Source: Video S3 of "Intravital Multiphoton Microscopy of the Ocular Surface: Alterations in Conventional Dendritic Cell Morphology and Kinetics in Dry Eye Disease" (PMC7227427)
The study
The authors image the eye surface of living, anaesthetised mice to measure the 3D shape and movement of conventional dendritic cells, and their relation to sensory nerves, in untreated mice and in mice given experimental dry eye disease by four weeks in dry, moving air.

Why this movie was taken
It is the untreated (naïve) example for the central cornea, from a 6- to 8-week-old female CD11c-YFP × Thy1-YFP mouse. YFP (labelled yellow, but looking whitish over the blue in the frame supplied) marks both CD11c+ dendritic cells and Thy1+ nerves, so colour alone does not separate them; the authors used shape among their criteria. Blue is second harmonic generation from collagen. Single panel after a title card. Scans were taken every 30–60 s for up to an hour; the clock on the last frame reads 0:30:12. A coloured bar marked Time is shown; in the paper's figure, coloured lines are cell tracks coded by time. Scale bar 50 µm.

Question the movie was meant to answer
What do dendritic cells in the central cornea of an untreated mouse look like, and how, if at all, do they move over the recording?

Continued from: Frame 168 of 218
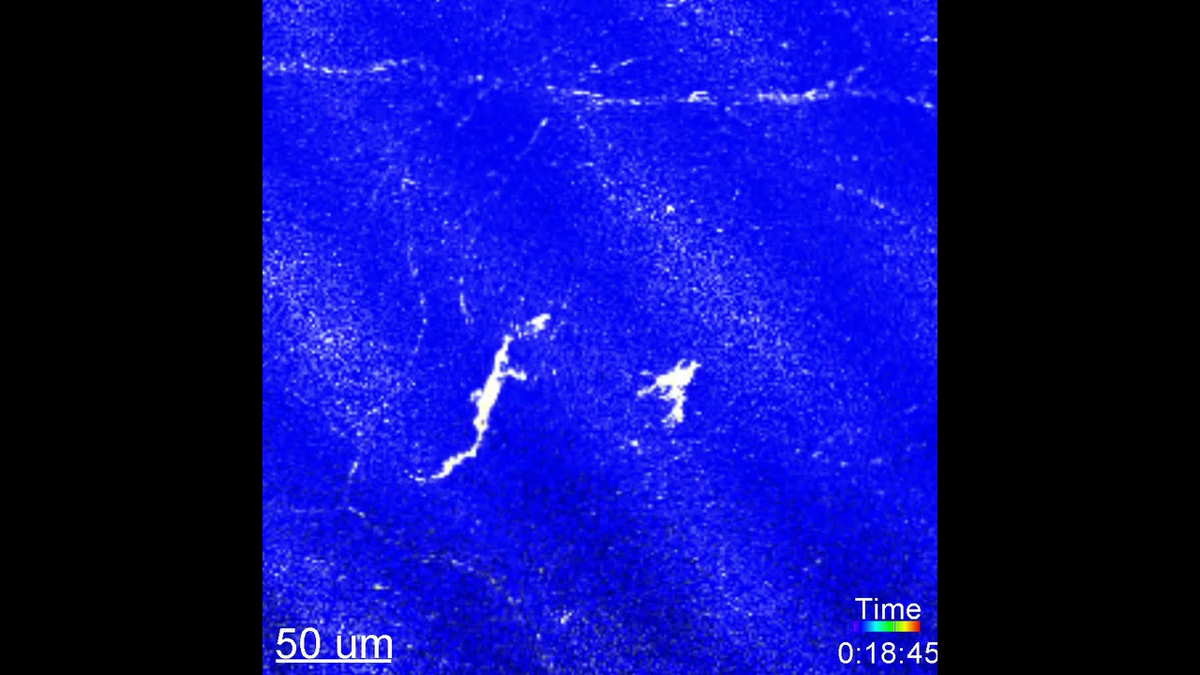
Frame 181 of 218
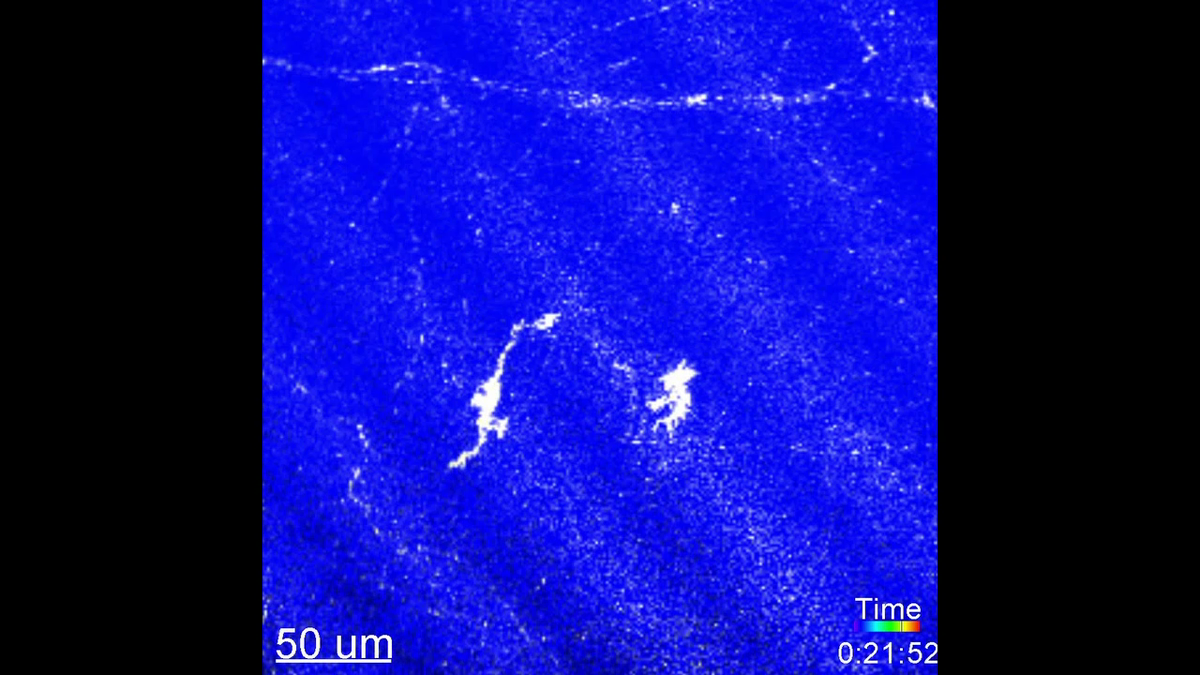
Both dendritic cells stay anchored but redistribute cytoplasm within their existing reach. The elongated cell's spindle-shaped body gathers into a shorter, thicker mass in its lower half, while its upper part thins progressively into a slender process that still ends in the bent arm. Because this builds over two scans, local contraction and cytoplasmic flow are more plausible than a focus change alone, though a tilt in depth could contribute.

The side process seen at 18:45 shrinks to short teeth by 19:47 and is gone by 21:52, while another, lower on the body, appears as a small hook at 20:49 and becomes a stout, forked process. This turnover fits probing by actin-driven protrusion. The lower tip shortens, lengthens and shortens again, so lasting retraction is not established.

The compact cell loses its earlier upper processes toward its neighbour. Its downward stalk thickens and curves, then bears several short branches on that same side. Its upper edge hardly moves, so its lower centre of mass reflects reshaping, not crawling.

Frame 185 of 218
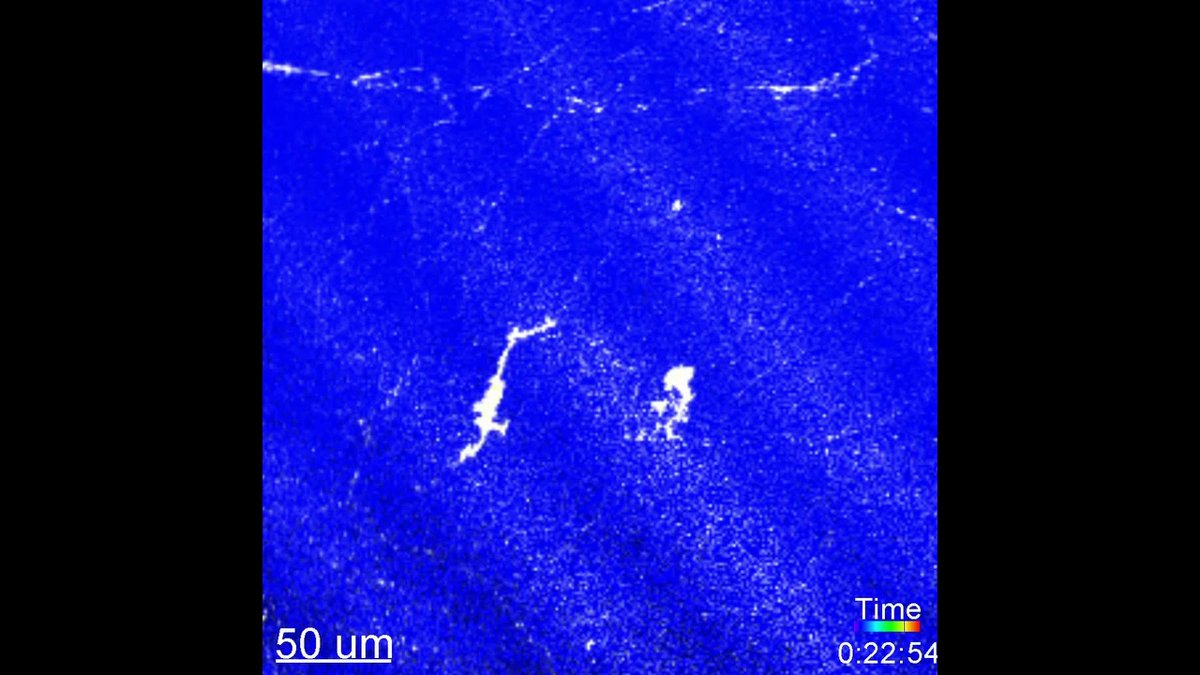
Both dendritic cells stay anchored through this 62-second step, and the elongated cell largely keeps the form it had just adopted. Its cytoplasm remains gathered in the lower half. The stout, forked side process survives a second scan at the same place, so it was a real protrusion that has held for at least a minute, perhaps stabilised by adhesion or its actin core.

The cell's upper arm keeps its reach but loses its swollen end and becomes an even, continuous process, possibly as cytoplasm moves along it. The lower tip ends about 5 µm shorter, with a faint haze beyond it, so partial dimming is as likely as retraction.

The compact cell keeps its upper mass, but its stalk narrows and its lower branches break into spots, some lying farther toward its neighbour. One of the outer spots sits where a stationary spot has shown since the first minutes, so it is probably a fixed structure such as an axon bead, not a branch tip. The axon trunk fragments in the same scan while other fibres appear, so a depth change probably accounts for much of this, and neither withdrawal nor new branching is established.

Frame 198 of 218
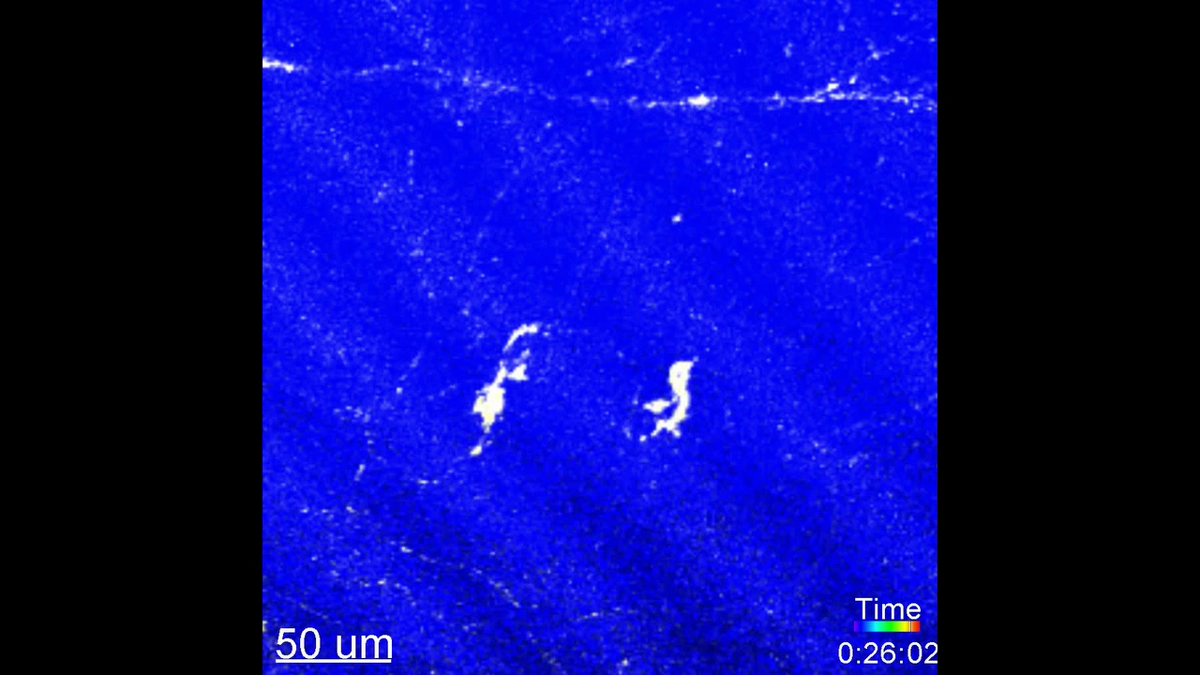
Both dendritic cells stay anchored and keep moving their protrusions to new sites. The gap between the cells and the small bright spot near the axon trunk narrows by about 6–8 µm, but this is mostly the spot moving: it ends about 5 µm farther from the trunk, while the trunk and the fine axons beside the cells hold their places within about 2 µm. The spot is therefore not a dependable landmark here, and neither cell has crawled toward it.

The elongated cell's stout lower side process shrinks to a short stub by 23:57 and is gone by 24:59. A slender spur appears higher on the body, toward the compact cell, becomes branched and about 10 µm long by 24:59, and persists as a blunter arm. With the trunk well in view, this replacement favours local actin disassembly and new assembly. A spur on the opposite side lasts one scan only.

Most of the compact cell's scattered spots resolve into processes pointing toward its neighbour, so the branching left uncertain earlier was real. The lowest branch reaches the stationary spot at 23:57 and then shortens, leaving the spot in place. The middle process thickens by 26:02 while the upper mass narrows, perhaps as cytoplasm moves into it.

The elongated cell finally spans about 60 µm, but gaps in its ends and fainter fine axons allow for dimming as well as retraction.

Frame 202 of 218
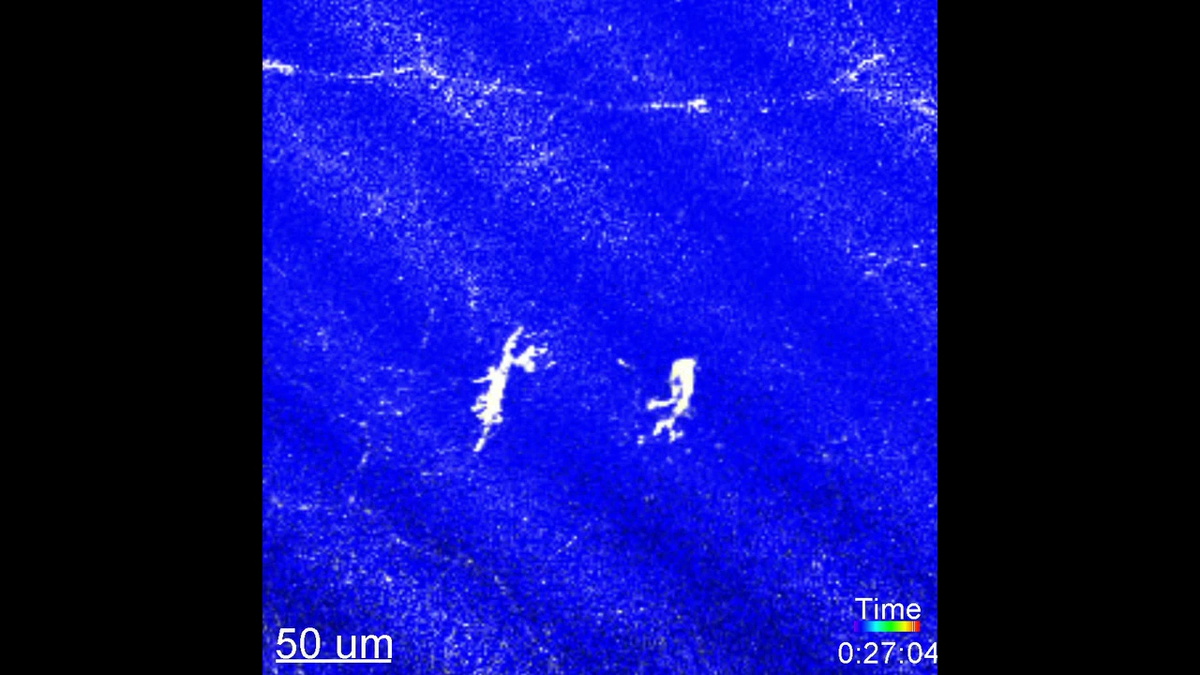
Both dendritic cells hold position through this 62-second step, while the elongated cell rearranges its upper end. Its upper arm loses the bend toward the compact cell and ends as a short, straight process. The side arm below it now sits about 6 µm higher and spreads into several fine tips. Local actin turnover, with one branch withdrawing as another extends, could do this without moving the body, although the bend may simply have left focus.

The gaps in this cell's upper and lower ends close, so they were dimming rather than separation. The lower tip stays at the same level, which argues against further retraction there. Short teeth line the outer edge of the body and are partly scan motion, but the uppermost is about 5 µm long and could be the start of a real protrusion.

The compact cell keeps its lower branches, and the process toward its neighbour becomes thinner at nearly unchanged reach. Since the axon trunk fragments and the landmark spot below it vanishes, a depth change may explain that thinning. An isolated spot between the cells lies where one has shown on and off since the early scans, on the line of the thread seen at 7:18, so it probably belongs to a fixed fibre there and to neither cell.

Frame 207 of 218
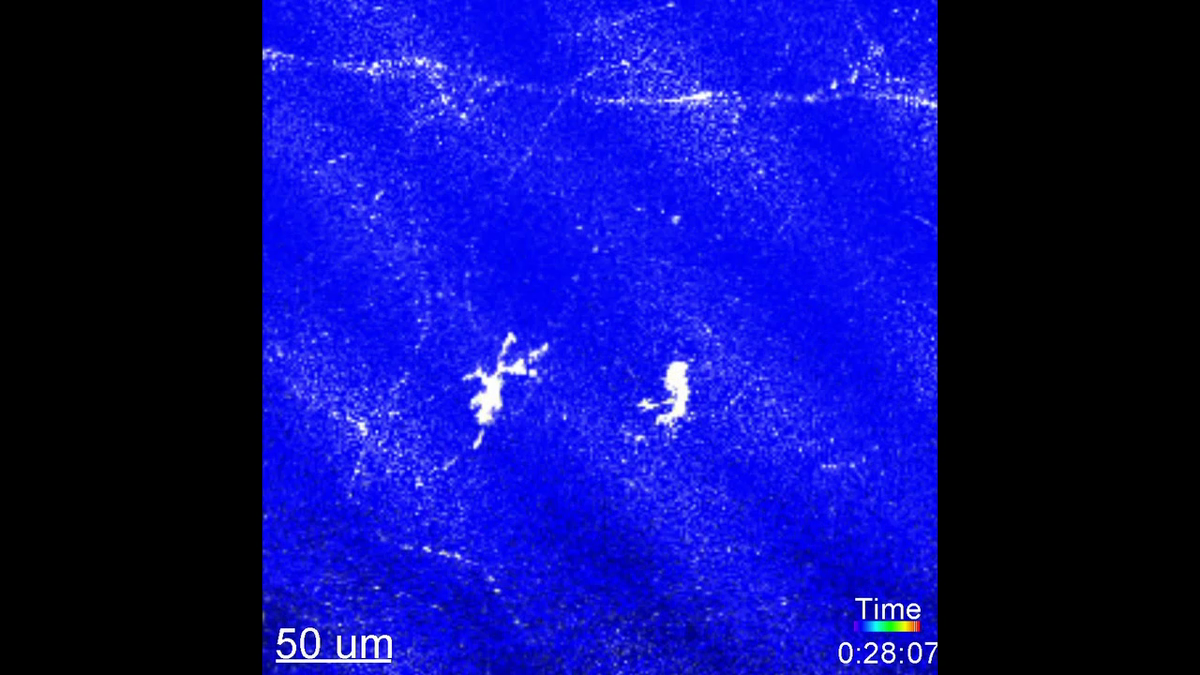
Both dendritic cells stay anchored, and the elongated one becomes more star-shaped. Its cytoplasm gathers into a thicker middle, and a process about 10 µm long projects from the side facing away from the compact cell. It stands where a tooth of about 5 µm showed in the previous scan, so it is better read as a protrusion growing over a minute than as scan motion. The opposite arm, toward its neighbour, persists and broadens into a wedge with divided tips, while the upper arm thins but stays extended. Local actin assembly could let the cell probe several directions at once.

The compact cell's stalk thickens as its lowest branches shorten by about 6 µm, so their cytoplasm may have been drawn back into the body. Its process toward the neighbour keeps nearly the same reach but has a dim gap behind a splayed tip.

The axon trunk and the landmark spot are clear again, which weakens simple signal loss as the cause, but a new fine axon segment shows that depth has also changed. The isolated spot between the cells has dimmed once more, as it has done repeatedly at that fixed place, so it still gives no sign of contact between them.

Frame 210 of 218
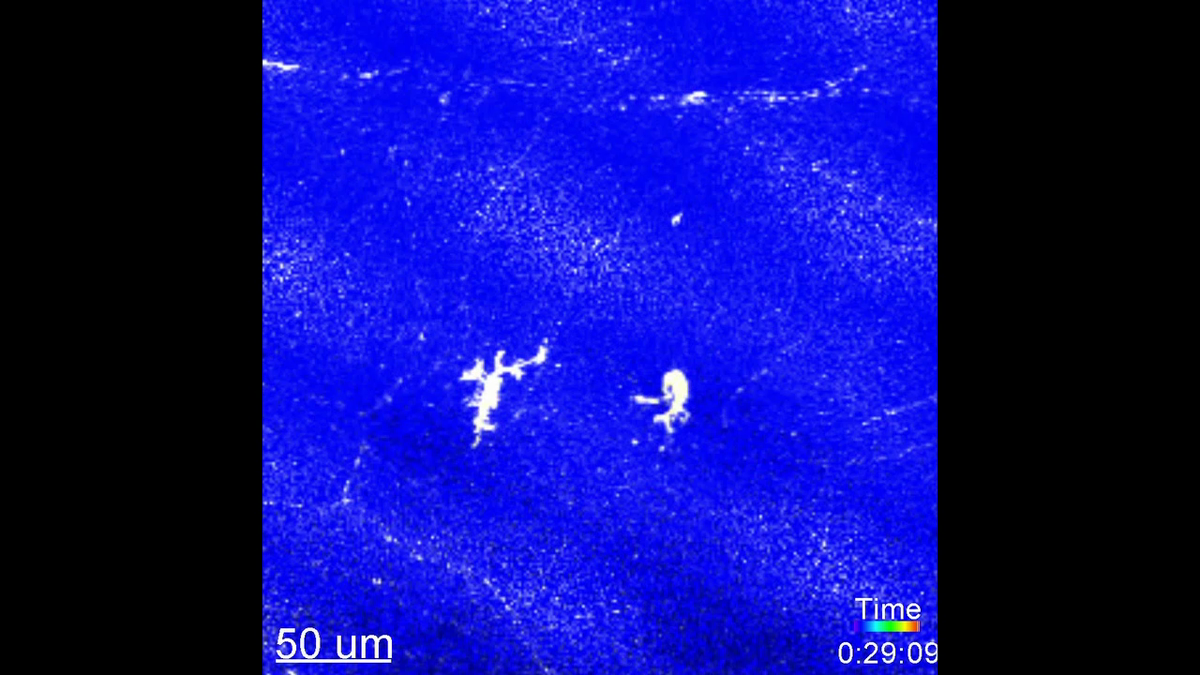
Both dendritic cells stay anchored, and the elongated one now favours its sideways arms over its upward one. Its upper arm is about 8 µm shorter, while the process facing away from the compact cell survives a second scan and thickens into a forked end, so it was a real protrusion. The opposite arm is now a slender, continuous branch with a knobbed tip at nearly unchanged reach, so its earlier gaps were probably dimming. Local actin disassembly in one arm and assembly in another could do this, perhaps with cytoplasm moving out of the body, whose middle has narrowed.

The compact cell's process toward its neighbour also becomes continuous, smooth and perhaps 3 µm longer. Its upper mass opens into a hook around a dim notch, and its stalk carries small lower branches.

The landmark spot remains clear in the same place, but the axon trunk breaks up and other fibres appear. A depth change could therefore explain the notch and part of the upper arm's loss.

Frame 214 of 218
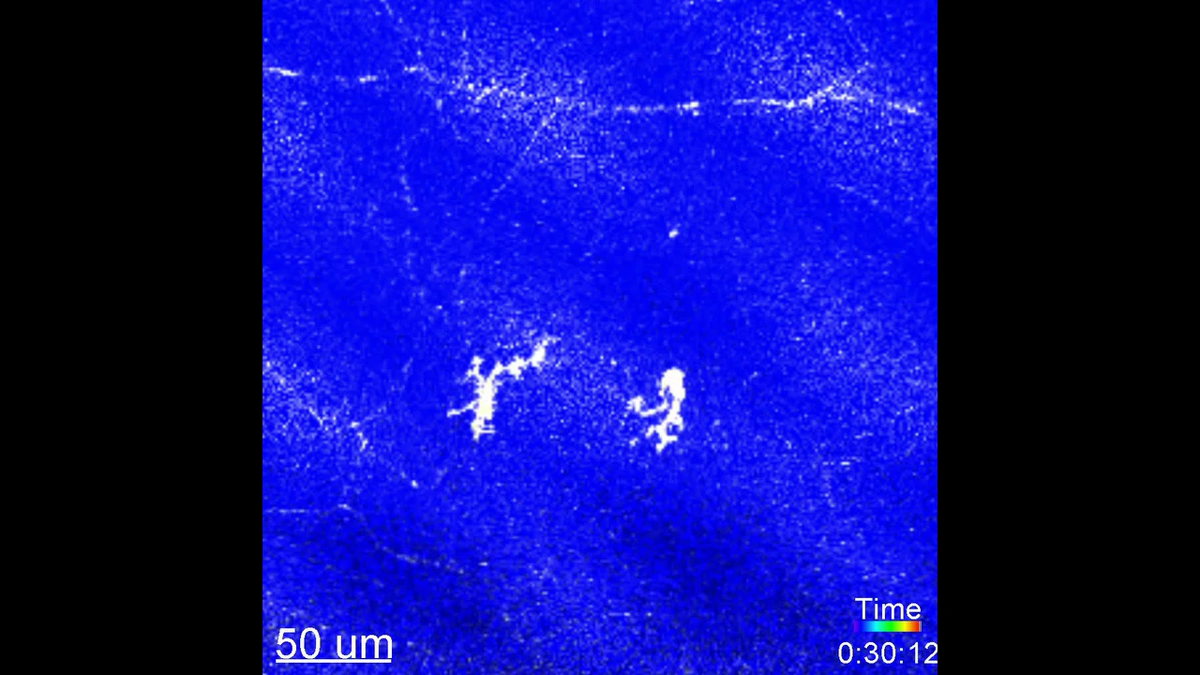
Both dendritic cells end the half hour still probing from nearly fixed positions. In this step the axon trunk and fine axons shift about 1–4 µm toward the cells and the small bright spot about 6 µm, while the cell bodies move little. The spot has now drifted about 9 µm from the trunk in eight minutes, so only the nerves serve as landmarks.

The elongated cell again shifts protrusion to a new site. Its upward arm is lost or absorbed into the base of the thicker arm toward the compact cell, and a slender process about 12 µm long appears lower on its far side. With the trunk clearer, actin-driven turnover is plausible, but the new process rests on one scan. The forked process above it persists in thinner form.

The compact cell's arm toward its neighbour bends and splays at nearly the same reach. Its lower branches reach about 8 µm farther; the stationary spot near them is still separate, so it does not account for the growth, though a second, dimmer spot seen before may. Its notch closes, so it was probably a focus effect.

Overall, the elongated cell's body ends within about 4 µm of its starting place against the nerves, and the compact cell's thick part 6–12 µm farther from the trunk, at most a very slow creep. Both act as sessile sentinels with active processes, not patrolling cells.

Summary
In this avascular cornea, two sparse YFP+ dendritic cells lie among Thy1+ axons over collagen and continually remodel their processes, probably by actin turnover, which would let them sample nearby tissue without patrolling. From 0:00 both reshape between successive scans. The elongated cell, about 73 µm long at first, stretches unevenly to about 86 µm by 8:20, shortens to 74 µm by 15:37 and extends again to about 87 µm at 16:40. It then gathers cytoplasm in its lower half (19:47–21:52), replaces side processes (20:49–26:02) and ends branched, about 57 µm across, at 30:12. The compact cell withdraws its upper arm between 8:20 and 11:27 as a downward spur grows, pulls back its first neighbour-side arm by 14:35, and grows new processes on that side by 26:02.

Measured against the nerves, the elongated cell's thick body ends within about 4 µm of where it began. The compact cell's thick body ends 6–12 µm farther from the axon trunk; its centre of mass moves 12–18 µm, the excess coming from the lost upper arm and the growing lower branches. Focus and tissue distortion make individual small changes uncertain.

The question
Partly answered. In this untreated central cornea, dendritic cells are few, with thick bodies and a handful of short or medium processes, and they vary from elongated and bent (frames 91, 99) to triangular (160) and branched (198, 214). Their processes move within one to a few minutes. Neither cell crawls across the field; the compact one creeps at no more than about 0.15–0.35 µm/min (compare 99 with 214). In the study's dry eye movie of the central cornea, by contrast, two of the marked cells shift by about 20 µm in the same half hour. Frames 129–155 and 181–198 best show sustained remodelling. In other work, dendritic cells of the untreated lacrimal gland likewise made sampling movements on short tracks (PMC7434984), whereas resting epidermal Langerhans cells were sessile with almost immobile dendrites (PMC2583051), so these corneal cells look more active than those. Two cells in one field cannot represent the population, no tracks are drawn, and one displayed plane or projection cannot show movement in depth or nerve contact.

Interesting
1. The compact cell's thick body drifts slowly away from the axon trunk while its neighbour's does not. This could be slow creep, or cytoplasm shifting within a fixed cell. Confidence is low to moderate: against a stationary spot close by, the drift is only about 6 µm. The small bright spot below the trunk cannot settle it, because it moves about 9 µm from the trunk in the last eight minutes. Registered 3D stacks with a nuclear marker would separate body movement from process changes.

2. Elongated, few-ended forms give way to more branched ones, and the elongated cell finishes shorter. This may be an ordinary sampling cycle or a response to anaesthesia, exposure or laser light. The shape change is fairly certain, its cause unknown. Longer recordings at different laser doses, with and without actin inhibition, would test this.

3. Late in the movie both cells hold arms toward the gap between them, with their tips still about 40 µm apart. A fixed spot and traces of a thin fibre, probably an axon, recur in that gap, so the cells may share a local cue, nerve-derived or otherwise, or be arranged by chance; confidence is low. Measuring arm direction across many cell pairs and nearby axons against randomised orientations, then placing a local chemokine or ATP source, would test for attraction.

